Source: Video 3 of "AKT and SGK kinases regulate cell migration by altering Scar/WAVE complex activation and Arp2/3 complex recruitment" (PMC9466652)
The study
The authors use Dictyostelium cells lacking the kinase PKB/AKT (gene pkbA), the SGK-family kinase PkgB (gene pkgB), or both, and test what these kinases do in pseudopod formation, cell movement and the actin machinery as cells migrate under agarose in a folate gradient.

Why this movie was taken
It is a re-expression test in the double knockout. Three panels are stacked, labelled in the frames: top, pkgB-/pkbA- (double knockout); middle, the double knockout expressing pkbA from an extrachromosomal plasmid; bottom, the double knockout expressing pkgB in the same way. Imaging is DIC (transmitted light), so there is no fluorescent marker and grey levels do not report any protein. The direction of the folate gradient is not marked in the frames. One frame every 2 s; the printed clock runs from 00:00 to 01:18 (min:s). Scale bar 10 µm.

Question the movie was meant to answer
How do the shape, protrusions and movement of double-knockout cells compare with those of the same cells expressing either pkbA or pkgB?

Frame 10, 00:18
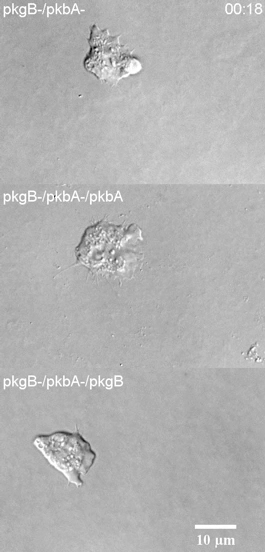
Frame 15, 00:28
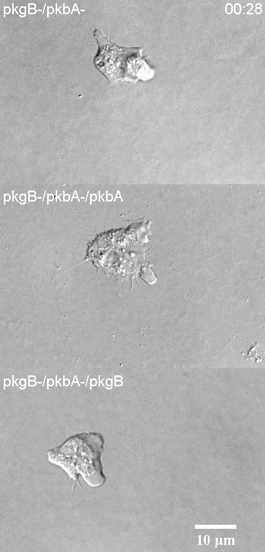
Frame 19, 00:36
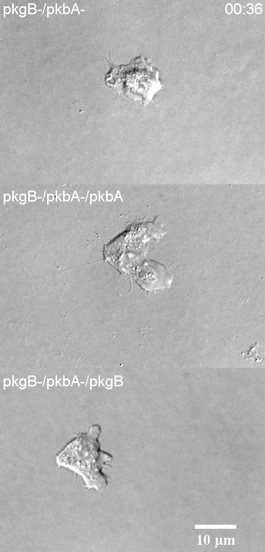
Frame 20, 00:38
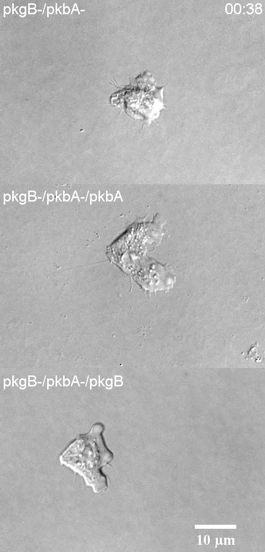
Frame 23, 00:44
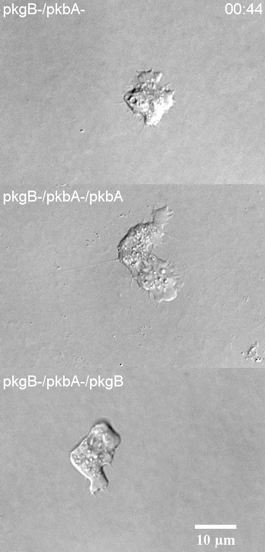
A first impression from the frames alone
The knockout's change from smooth lobes to all-round spikes coincides with a mechanical or focal disturbance. Seen: before frame 19 this cell makes two smooth, granule-free lobes (frames 8-10 and 14-15) and keeps a recognisable front. Between frames 18 and 21 the speck and the cell are displaced together by roughly 8 µm. Over these same frames, fine spikes become visible around much of the outline, a second lobe and a waist appear, and no comparably large smooth dome forms again. By eye the body covers about 11 µm in the first 36 s and about 7 µm in the last 38 s, after correcting for the shift. Inference: much of what looks like a genotype phenotype (small spiky protrusions, competing lobes) may be a response to stage motion or agarose shear, or may be fine fibres made visible by a changed focal plane. Known: Dictyostelium responds to shear and mechanical stimulation by reorganising actin. The notes treated the shift only as a tracking correction.

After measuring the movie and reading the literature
Stage jump probably did not make cell spiky
The microscope field really does jump by 8.5 µm under one knockout cell, but that cell was already losing its smooth lobe and growing spikes before the jump and kept its speed through it, and an undisturbed knockout cell in another movie is just as spiky and changeable, so the jump is not needed to explain its look.

The question is whether a double-knockout cell looks spiky and slow in this rescue movie because the specimen was jolted, not because of its genotype. The evidence is 1 cell and 1 jolt. The decisive test, jolted against unjolted double-knockout cells in number, cannot be run with these movies.

The jolt is real. Only the top panel moves: a stationary speck shifts 3.7 and then 4.7 µm in consecutive intervals, 8.5 µm in all. Illumination stays fixed while cell and speck move, so the stage moved. Re-centring by the operator is likely but inferred.

The changes do not start at the jolt. The second smooth lobe is already angular and spiked at frames 16-18, retraction fibres stand on the trailing corner from frame 14, and an upper bulge rises at frame 18. Speed is 24.6 µm/min before, 25.9 across and 20.9 just after the jolt, and then declines to 6.5. Detected spikes average 3.3 per frame before and 3.7 after. Speck contrast just after the jolt is close to that at the start of the movie, so a large focus change is unlikely.

Some results lean the other way. The two shift frames have the highest block spike count, the cell is slower later, granule contrast rises slightly, and no comparably large dome returns. Dome size could be judged only by eye, because two automatic measures failed.

Video 1 supplies one undisturbed double-knockout cell beside a speck that stays at one pixel in all 60 frames. It grows spikes around its outline, forms a waist and competing lobes, and turns rounded front lobes at frames 7-8 into spikes by frames 10-14, though none of its lobes is as large as the dome here. Its speed swings between 1.6 and 28.9 µm/min, and its spike differences span -4.7 to +4.0, against +0.8 at the jolt. One pkbA- cell moved twice in Video 1 goes on making smooth lobes, a weaker control because the genotype differs.

The source paper already describes thin, short-lived protrusions in this mutant and measures 200 or more cells, so its phenotype does not rest on this clip. Figure S2B apparently shows this cell on both sides of the jolt. Load under agarose promotes blebs, not spikes; shear signals peaking at 6-9 s leave room for a contribution to the later slowing.

Verdict: a true stage move that most likely coincides with ordinary fluctuation. Tracks should be corrected for it.

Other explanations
1) Mechanical response to the move or agarose shear, at least contributing to the later state (about 0.12). For: overlap in time; the slowing starts about 8-10 s after the shift, and a 2 s shear flow on Dictyostelium gives cortical responses peaking at 6-9 s (PMC8415421); the spike block maximum lies at frames 19-20. Against: the shape change starts earlier; glass and agarose should travel together (inference); load under agarose promotes blebs within 10 s, not spikes (PMC7007555), though load is not shear; in the 1 other jolted cell (Video 1 pkbA-) smooth lobes continue, although that cell keeps the SGK kinase and was already spiky.
2) Changed focus reveals fibres (about 0.06 as main cause). For: speck contrast drops 82 to 73 and drifts to 67; granule contrast is slightly higher after the shift. Against: contrast just after the shift is close to that of frames 1-6; fibres are sharp at frames 14-18; background noise does not step; focus does not create a waist. A small share is possible.
3) Re-crop or splice: unlikely; illumination stays fixed while cell and speck move, clock continuous.
4) Detector insensitivity hides a real rise in spikes: possible, since short spikes are undercounted; the order of events by eye does not depend on it.

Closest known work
Nearest: PMC9466652 (source; opened, main passages): same cells, same thin short-lived protrusions. Left as new: only that this clip contains an 8.5 µm stage move, a caution for tracking. PMC8415421 (opened, passages): 2 s shear flow, cortical markers peak at 6-9 s; differs in flow without agarose and no spike switch reported in the passages read. PMC7007555 (opened, passages): load under agarose shifts cells to blebs within 10 s; opposite direction. PMC5800805 (opened, passages): loss of SCAR and WASP replaces pseudopods by filopod-like spikes; genotype-caused spikes, other genes. PMC6413885, PMC6799977 (abstracts in search results only): spontaneous changes of protrusion or migration mode.

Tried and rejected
Mask-opening spike count: merges neighbouring spikes. Ring detector: sees only long fibres; near zero on visibly spiky frames. First speck tracker: lost the speck in frames 1-17, replaced in a check. Smooth-patch measure 1: zero even on obvious domes. Smooth-patch measure 2: picks up the pkgB-rescue lobe (17 µm2 at frame 39) but misses the knockout domes at frames 14-15, so not used; taken at face value it shows no fall after the shift. Video 1 speck A is overrun by the cell; speck B is the reference. Offsets of 1-3 px in a check for the Video 1 double knockout come from a cell entering the window, since speck B does not move.

